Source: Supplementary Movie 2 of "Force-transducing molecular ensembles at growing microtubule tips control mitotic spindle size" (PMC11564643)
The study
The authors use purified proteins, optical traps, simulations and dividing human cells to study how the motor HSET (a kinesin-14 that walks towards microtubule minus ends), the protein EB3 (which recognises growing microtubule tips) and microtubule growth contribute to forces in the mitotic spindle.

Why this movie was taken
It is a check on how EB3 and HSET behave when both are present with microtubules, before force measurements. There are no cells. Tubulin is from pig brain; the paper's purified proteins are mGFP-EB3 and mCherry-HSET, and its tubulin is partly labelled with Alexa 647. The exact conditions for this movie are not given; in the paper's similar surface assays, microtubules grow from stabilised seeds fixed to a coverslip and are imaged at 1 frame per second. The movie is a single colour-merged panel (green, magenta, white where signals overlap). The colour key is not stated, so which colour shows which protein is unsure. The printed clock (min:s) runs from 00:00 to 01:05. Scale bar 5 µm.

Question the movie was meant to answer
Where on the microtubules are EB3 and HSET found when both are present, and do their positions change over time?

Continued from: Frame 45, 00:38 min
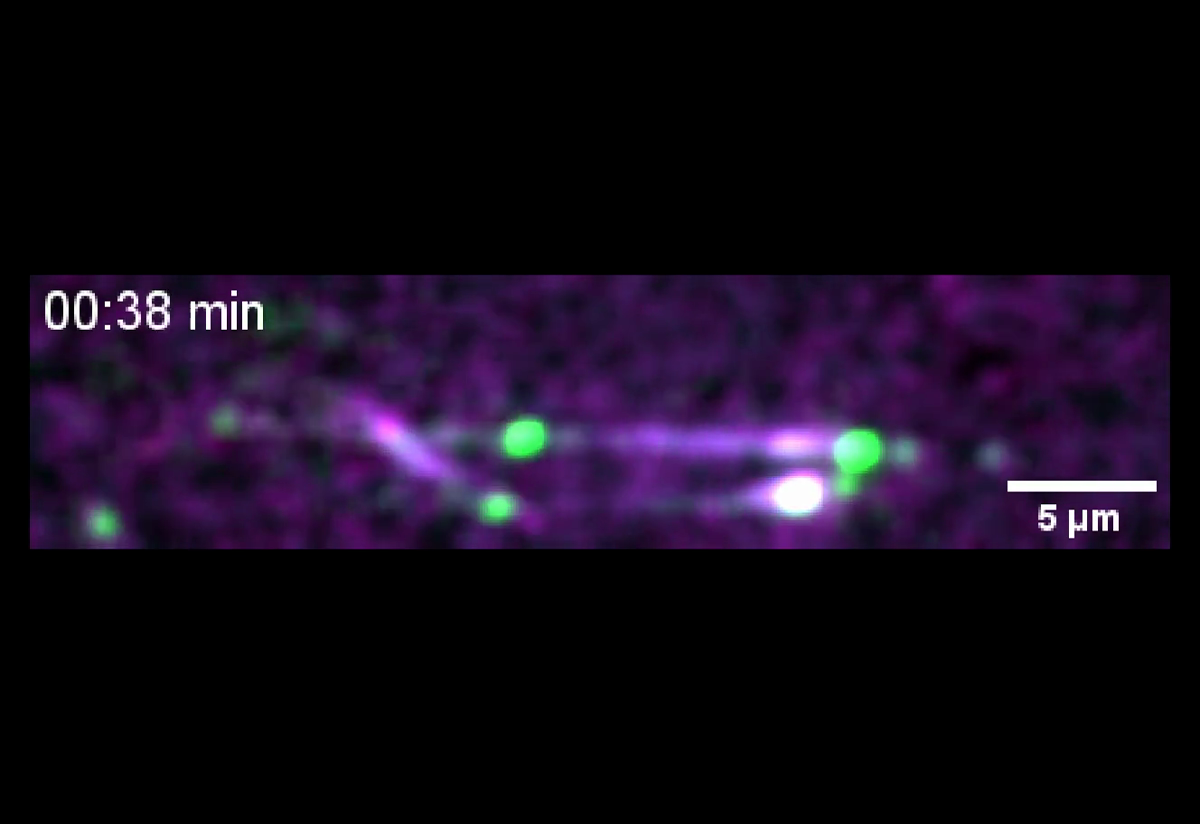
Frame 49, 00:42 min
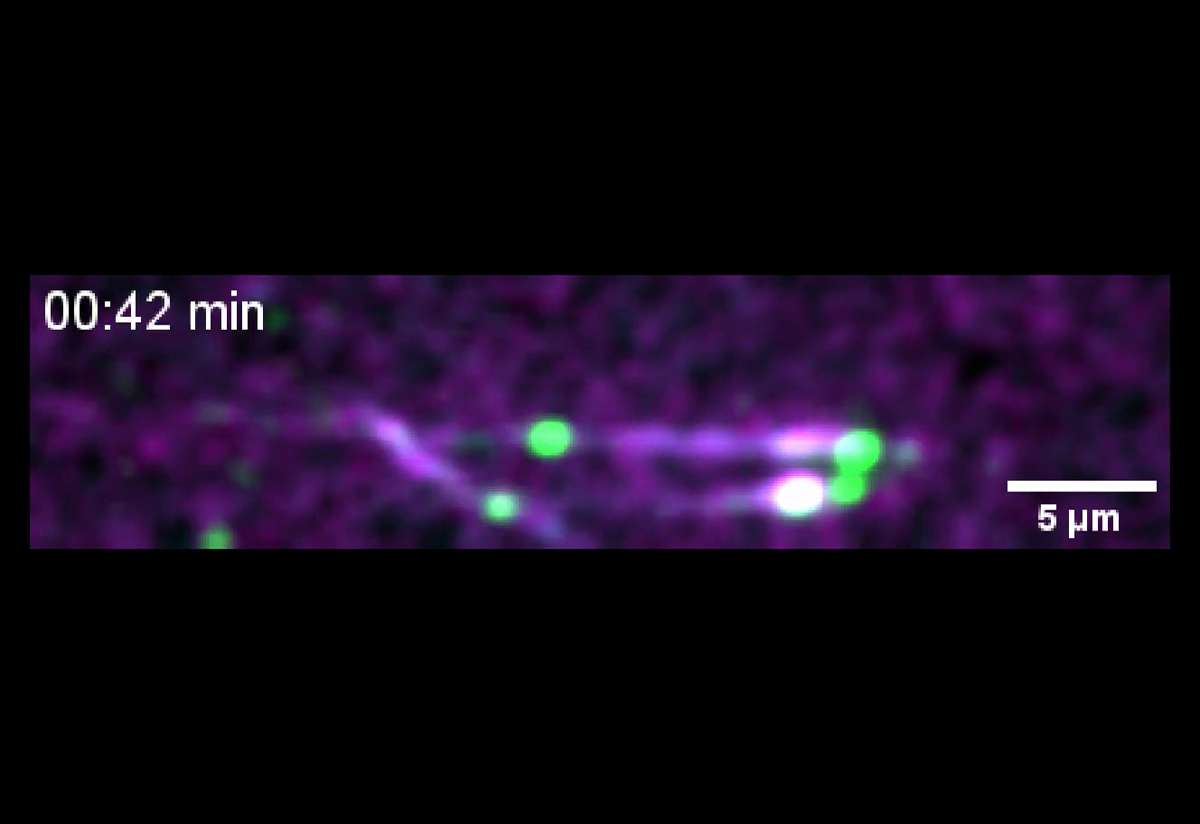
The two EB3-rich clusters now behave differently. The large one continues along the long microtubule, away from its growing tip, covering about 0.9 µm in 4 s, still with a weak HSET signal moving with it. The smaller one stops on the oblique microtubule's lower extension, shifting by no more than about 0.1 µm, so each cluster seems to engage its own track independently.

From 40 s the stalled cluster looks paler, with more of the presumed HSET label overlapping it, while similar signal strengthens on the lattice just outside it. HSET may be joining this cluster too, but HSET on the lattice underneath would look the same. It probably stalled where the faint microtubule from the mixed body meets this one, perhaps held by both, since no minus end is evident. EB3 from the mixed body now sits as a separate lobe against the long filament's stuck cluster, so that body is not wholly static.

The tip's EB3 fades, reappears a little farther out at 41 s, then fades again, consistent with continued slow growth. The unattached cluster jumps about 2.6 µm in one second, then slows, which suits loose, non-motor movement.

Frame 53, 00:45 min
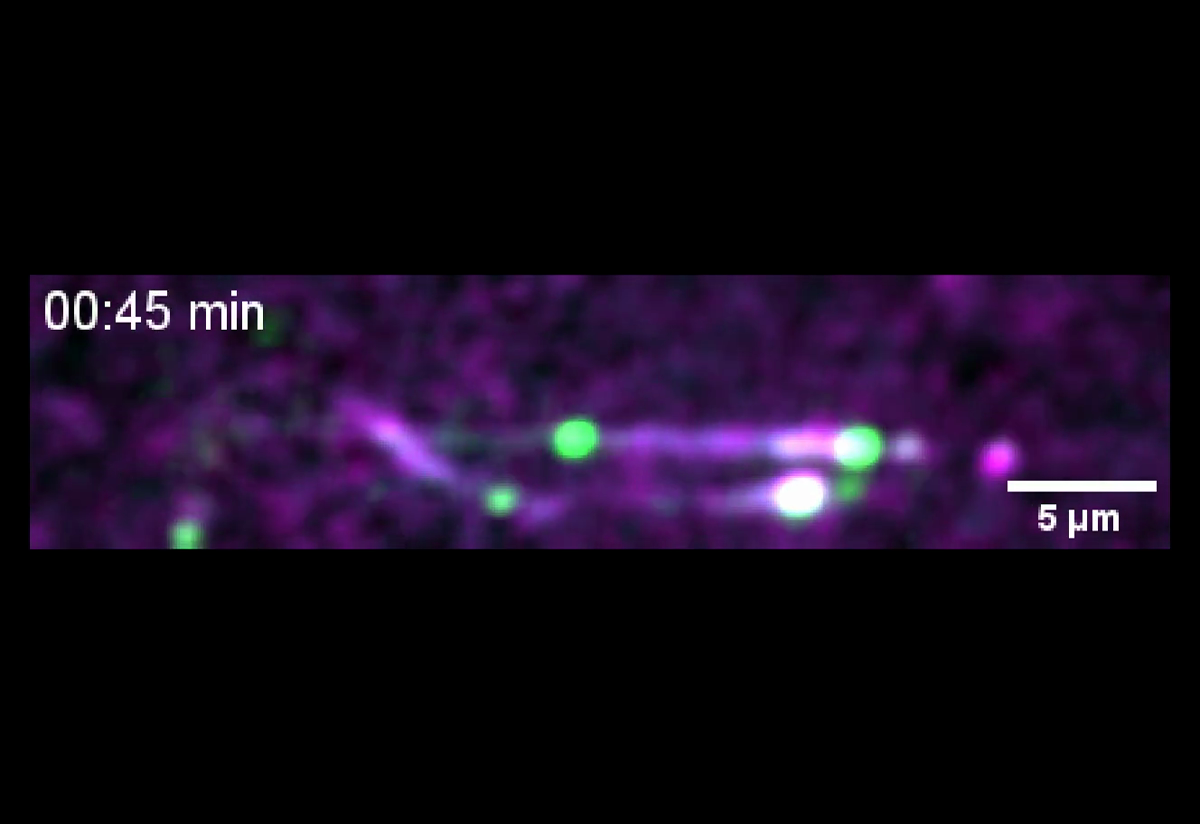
The large, presumed EB3-rich cluster still travels in one direction along the long microtubule, gaining about 0.8 µm in 3 s in nearly equal steps. At just under 0.3 µm/s it is somewhat faster than before, and it is now nearing the stretch of lattice coated with HSET, which will test whether a crowded track slows it.

The smaller cluster remains almost stalled, creeping inward by no more than about 0.2 µm. Its overlap with HSET weakens rather than builds. The HSET-coated lattice just outside it shifts toward the faint microtubule from the mixed body, perhaps because that loose segment swings, though HSET redistribution could look similar.

The HSET-like body beyond the long filament's clustered end lights up strongly at 43 s, dims, then brightens again in the same place. It has flickered weakly at this site since the start, so HSET probably keeps binding the glass or an unseen filament there; no transport is visible.

The growing tip's EB3 brightens at 43 s about 0.4 µm beyond where it was at 41 s, so growth has continued. It is nearly lost by 45 s, which could be EB3 unbinding or the tip moving away from the glass; shrinkage is not resolved.

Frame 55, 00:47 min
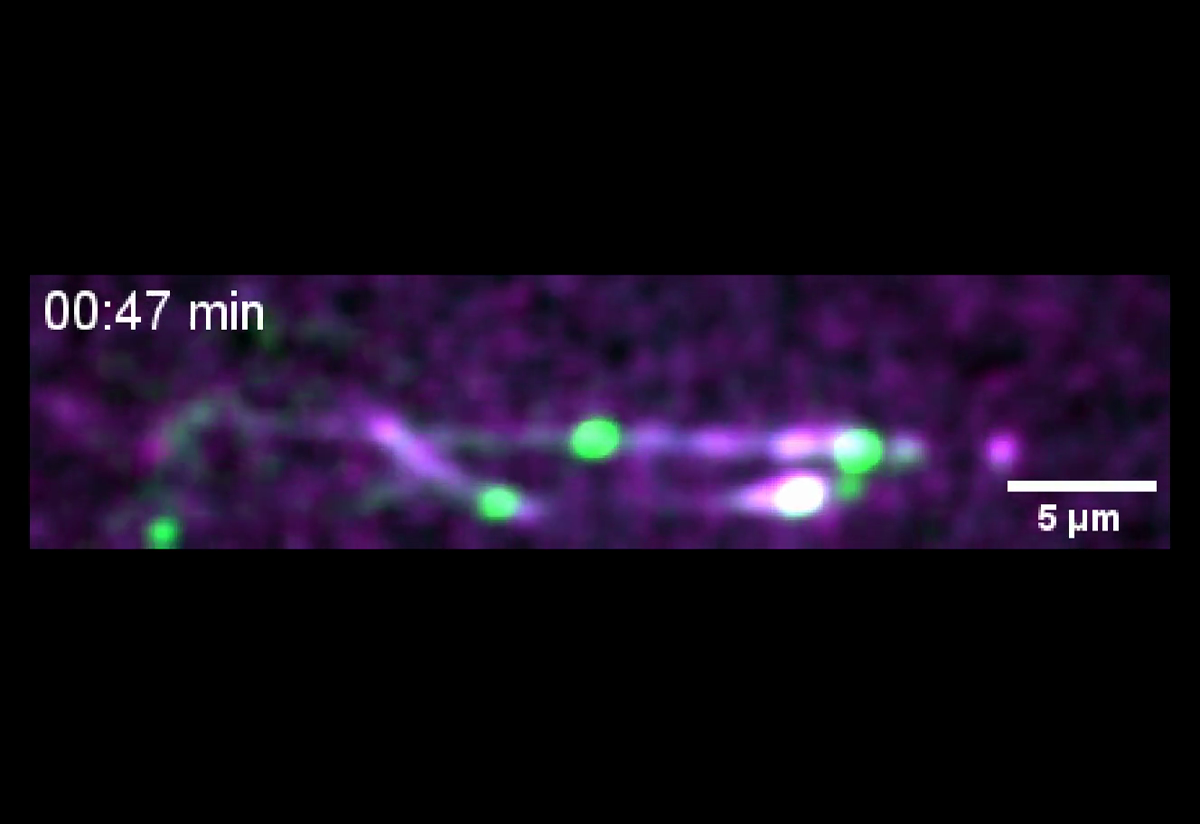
The large, presumed EB3-rich cluster reaches the edge of the HSET-coated lattice without slowing, moving about 0.7 µm in 2 s (just over 0.3 µm/s). It has only met the edge, so the crowding test is still ahead.

The smaller cluster stays stalled but brightens, perhaps by gaining EB3 or settling closer to the glass. The HSET patch just outside it moves back about 0.6 µm until they nearly touch. HSET could be walking inward, but since this patch shifted outward earlier, a loose, swinging segment is at least as likely.

Beyond the oblique microtubule, weak EB3 signal now traces a curved filament that continues the long microtubule. Its growing end is probably unanchored and flexible, so the EB3 loss at 45 s may reflect the tip lifting out of view rather than a growth pause. A faint streak at 46 s reaches toward the drifting small cluster, which keeps moving outward at about 0.4 µm/s; my "unattached" label may be wrong, though a tether is unproven.

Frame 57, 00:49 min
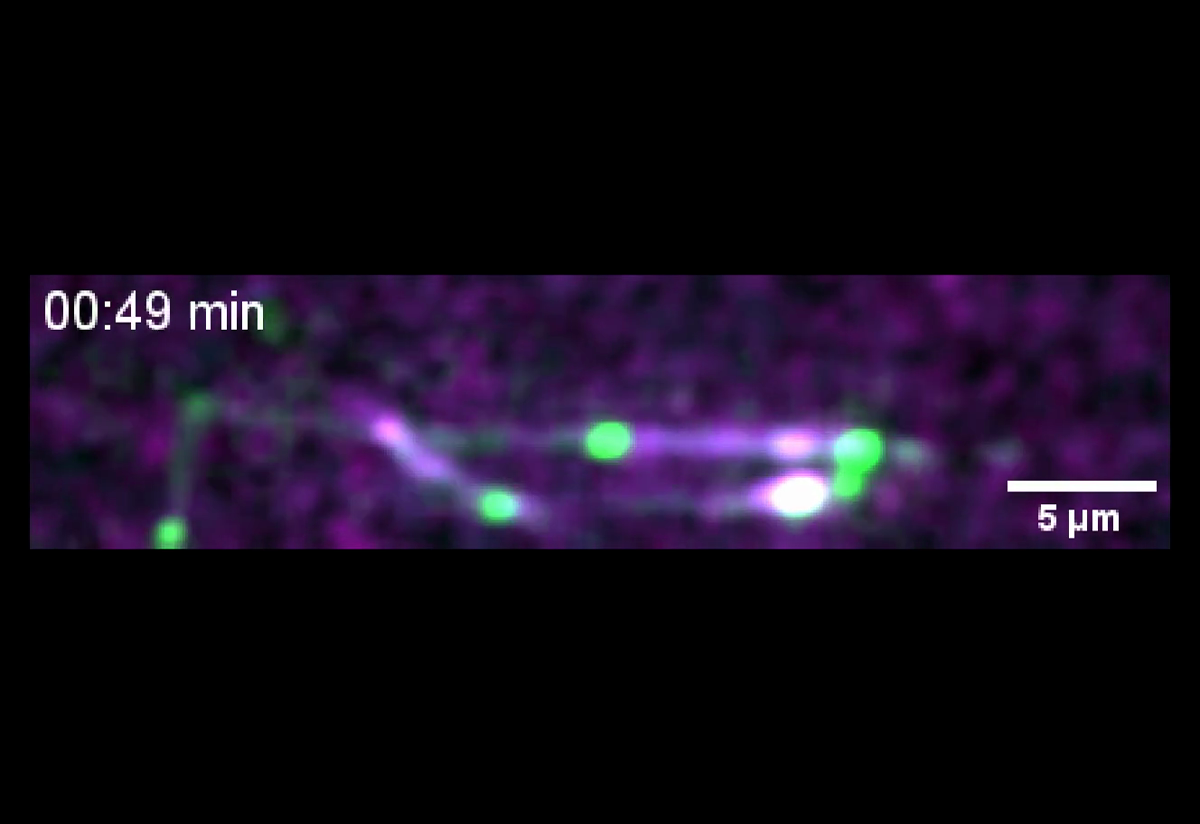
The growing tip shows again: at 49 s an EB3 spot lies at the outer end of the long microtubule's extension, where steady growth at just over 0.09 µm/s since the start would have put it. Growth therefore seems to have carried on through the loss of EB3 at 45 s. A faint, EB3-like line about 4 µm long runs from this spot to the small cluster I called unattached, which slips back about 0.3 µm by 48 s and then holds, so it now looks tethered. Growth could not lay down 4 µm this quickly, and microtubules are too stiff to turn this sharply without strain or damage, so a second filament settling into view near the tip is a likely explanation.

On the oblique microtubule's lower extension, the HSET patch moves about 0.45 µm further inward and reaches the stalled cluster. The cluster itself does not move, so this looks more like HSET travelling than the whole segment swinging.

The large EB3-rich cluster keeps its direction but gains only about 0.45 µm in 2 s as it meets the HSET-coated stretch. Crowding could be slowing it, though it has moved at 0.2 µm/s before.

The HSET-like body beyond the clustered end fades over 2 s, probably by unbinding.

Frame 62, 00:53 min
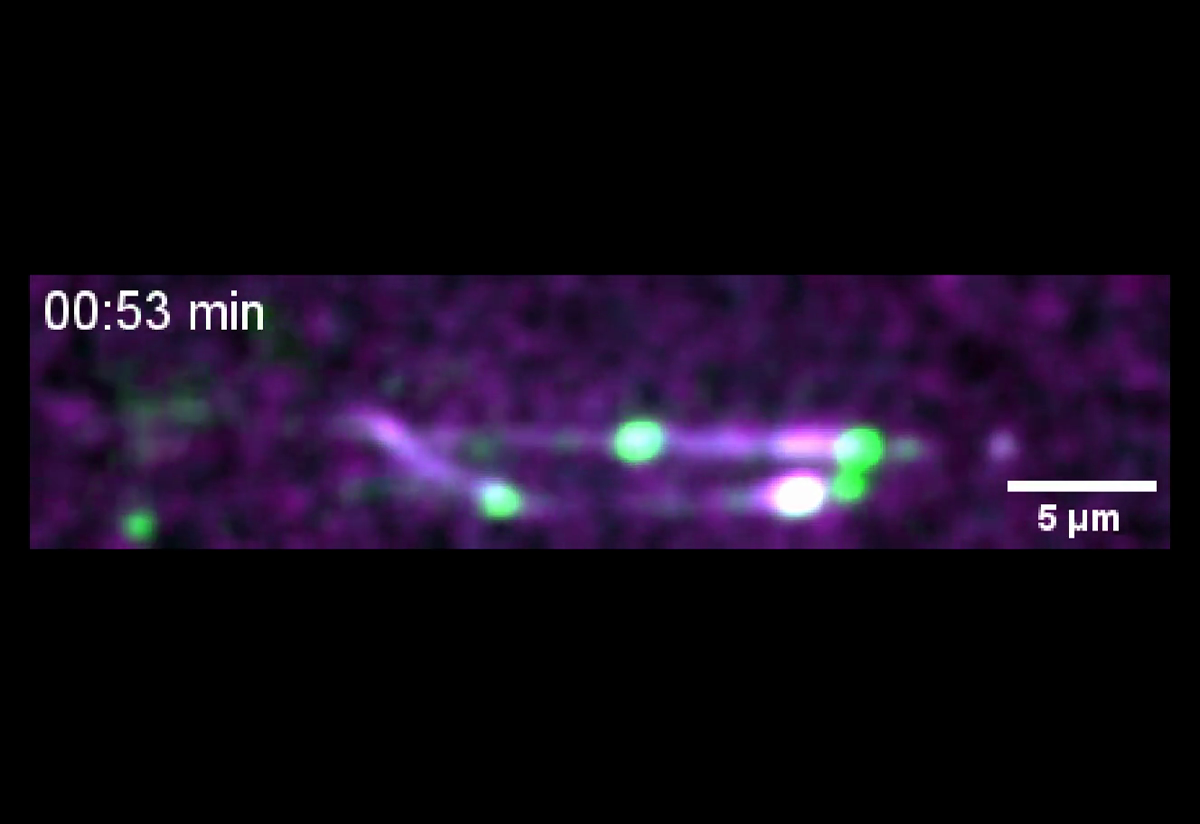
HSET travelling in along the oblique microtubule's lower extension now passes through the stalled smaller cluster. The HSET focus moves about 0.7 µm inward in 4 s, overlapping the cluster most strongly at 51-53 s and ending on its inner side. The cluster holds its place, so HSET can move past EB3 here without carrying it; the direction is away from that microtubule's lower end.

The large, presumed EB3-rich cluster moves into the edge of the HSET-coated lattice without stalling. It gains about 1.0 µm in 4 s in nearly equal steps (0.25 µm/s), so the crowding suggested at 49 s has little effect so far. It looks paler by 53 s because HSET signal at its centre rises above the lattice around it, from HSET inside it or gathered beneath. The densest HSET zone, next to the stuck cluster, is still ahead.

The filament-like line to the small outer cluster fades at 50 s and is lost by 51 s, while the cluster jumps about 0.7 µm outward, then creeps. A tether may have detached or swung away from the glass. The growing tip's EB3 is weak and patchy but still traceable, slightly farther out by 53 s.

The HSET-like body beyond the clustered end returns at 52 s, then dims, which fits repeated binding better than bleaching.

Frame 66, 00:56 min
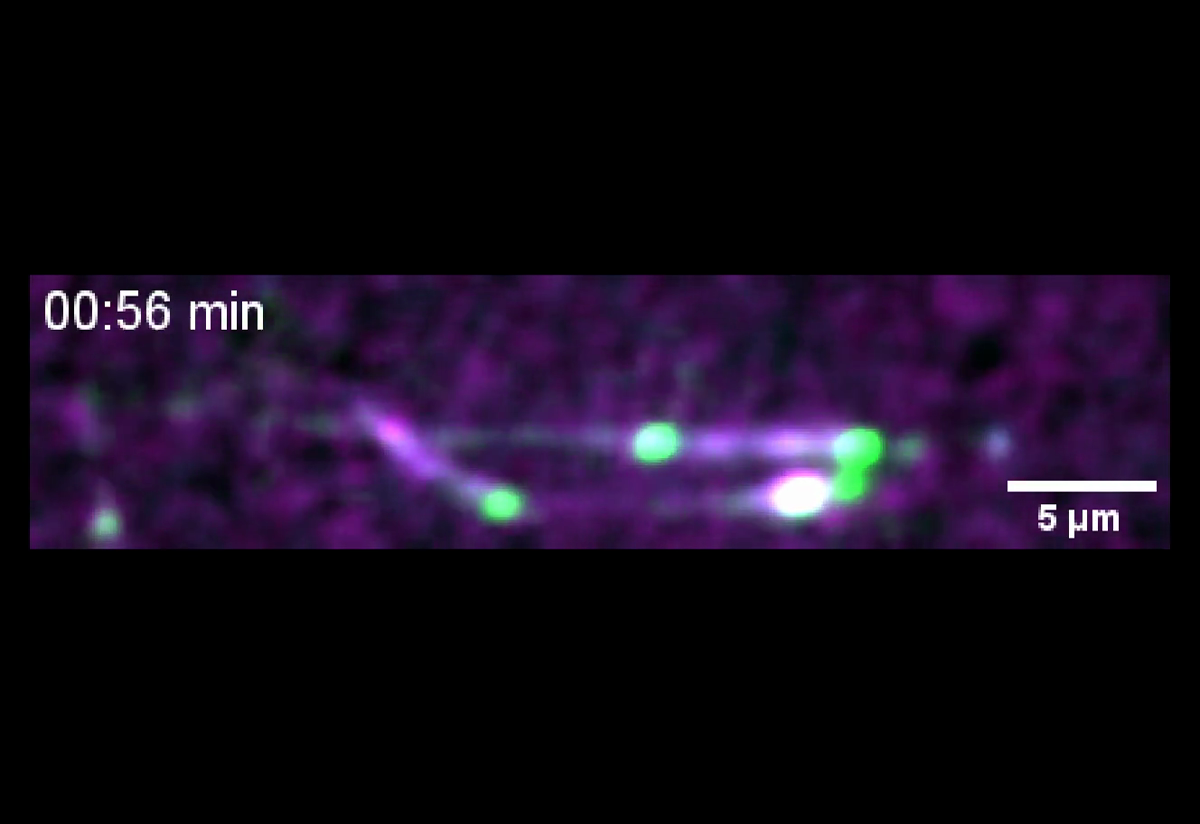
The large, presumed EB3-rich cluster hesitates as it crosses a standing HSET focus on the long microtubule, then recovers. It gains about 0.6 µm in 3 s, and its one-second steps lengthen from roughly 0.1 to 0.3 µm. Brief crowding by HSET could explain this, but the cluster also hesitated at 26-27 s and then sped up. The HSET coat therefore does not block it, and the densest zone is still several micrometres ahead.

On the oblique microtubule, the HSET focus that passed through the stalled cluster slows to under 0.1 µm/s and dims at the cluster's inner edge, while the cluster stays put. The overlap was therefore transient rather than a lasting union.

The small outer cluster moves outward by about 1.1 µm, mostly after 54 s. By 56 s it looks paler, with a short, faint streak rising from it. Because it lies away from the HSET-coated lattice, this hints at HSET joining an EB3-like cluster, though HSET on an unseen filament or noise could look similar. The streak stands apart from the growing tip, which remains faintly marked by EB3 and has gained a little more length, so it probably belongs to another filament.

The HSET-like body beyond the clustered end brightens at 54 s and fades again, consistent with repeated binding.

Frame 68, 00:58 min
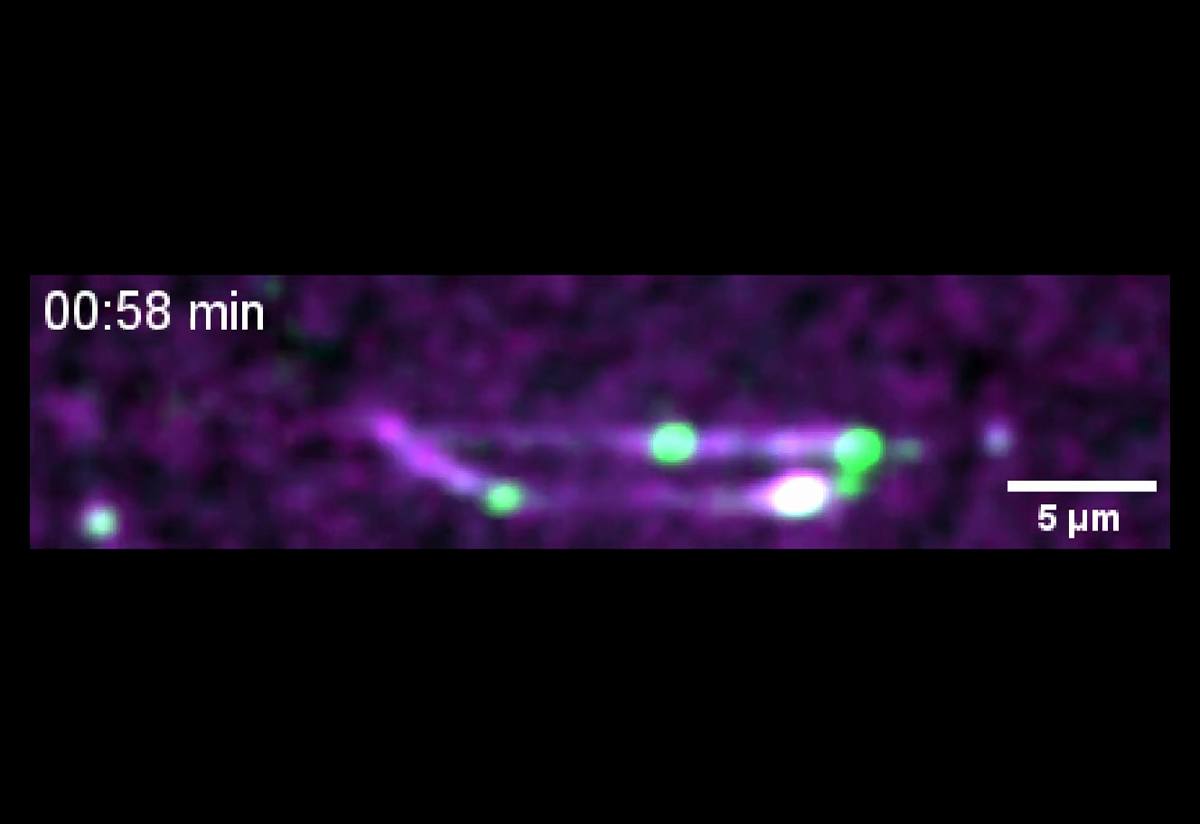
The large, presumed EB3-rich cluster keeps moving along the long microtubule even with HSET lattice directly ahead. It gains about 0.6 µm in 2 s (0.3 µm/s) without hesitating, so HSET at this density is not an effective roadblock. HSET label overlaps it, usually above the level of the surrounding lattice, but how much is inside the cluster cannot be separated here.

On the oblique microtubule, a bright HSET patch stands about 1 µm inward of the stalled cluster by 58 s. It is probably the focus that passed through the cluster, now moving on and gathering more HSET, although the dim step at 57 s leaves some doubt. The cluster itself shifts only about 0.2 µm, mostly sideways, which suits a flexing filament better than renewed transport.

The small outer cluster shows mainly EB3-like signal at 57 s, then looks pale and bright at 58 s. HSET could be binding briefly, but separate movement of two nearby particles or focus changes could look similar. Its streak fades and it now nearly stops.

EB3 along the long microtubule's extension fades, leaving its growing tip untraceable; loss of EB3 and movement out of focus cannot be separated.

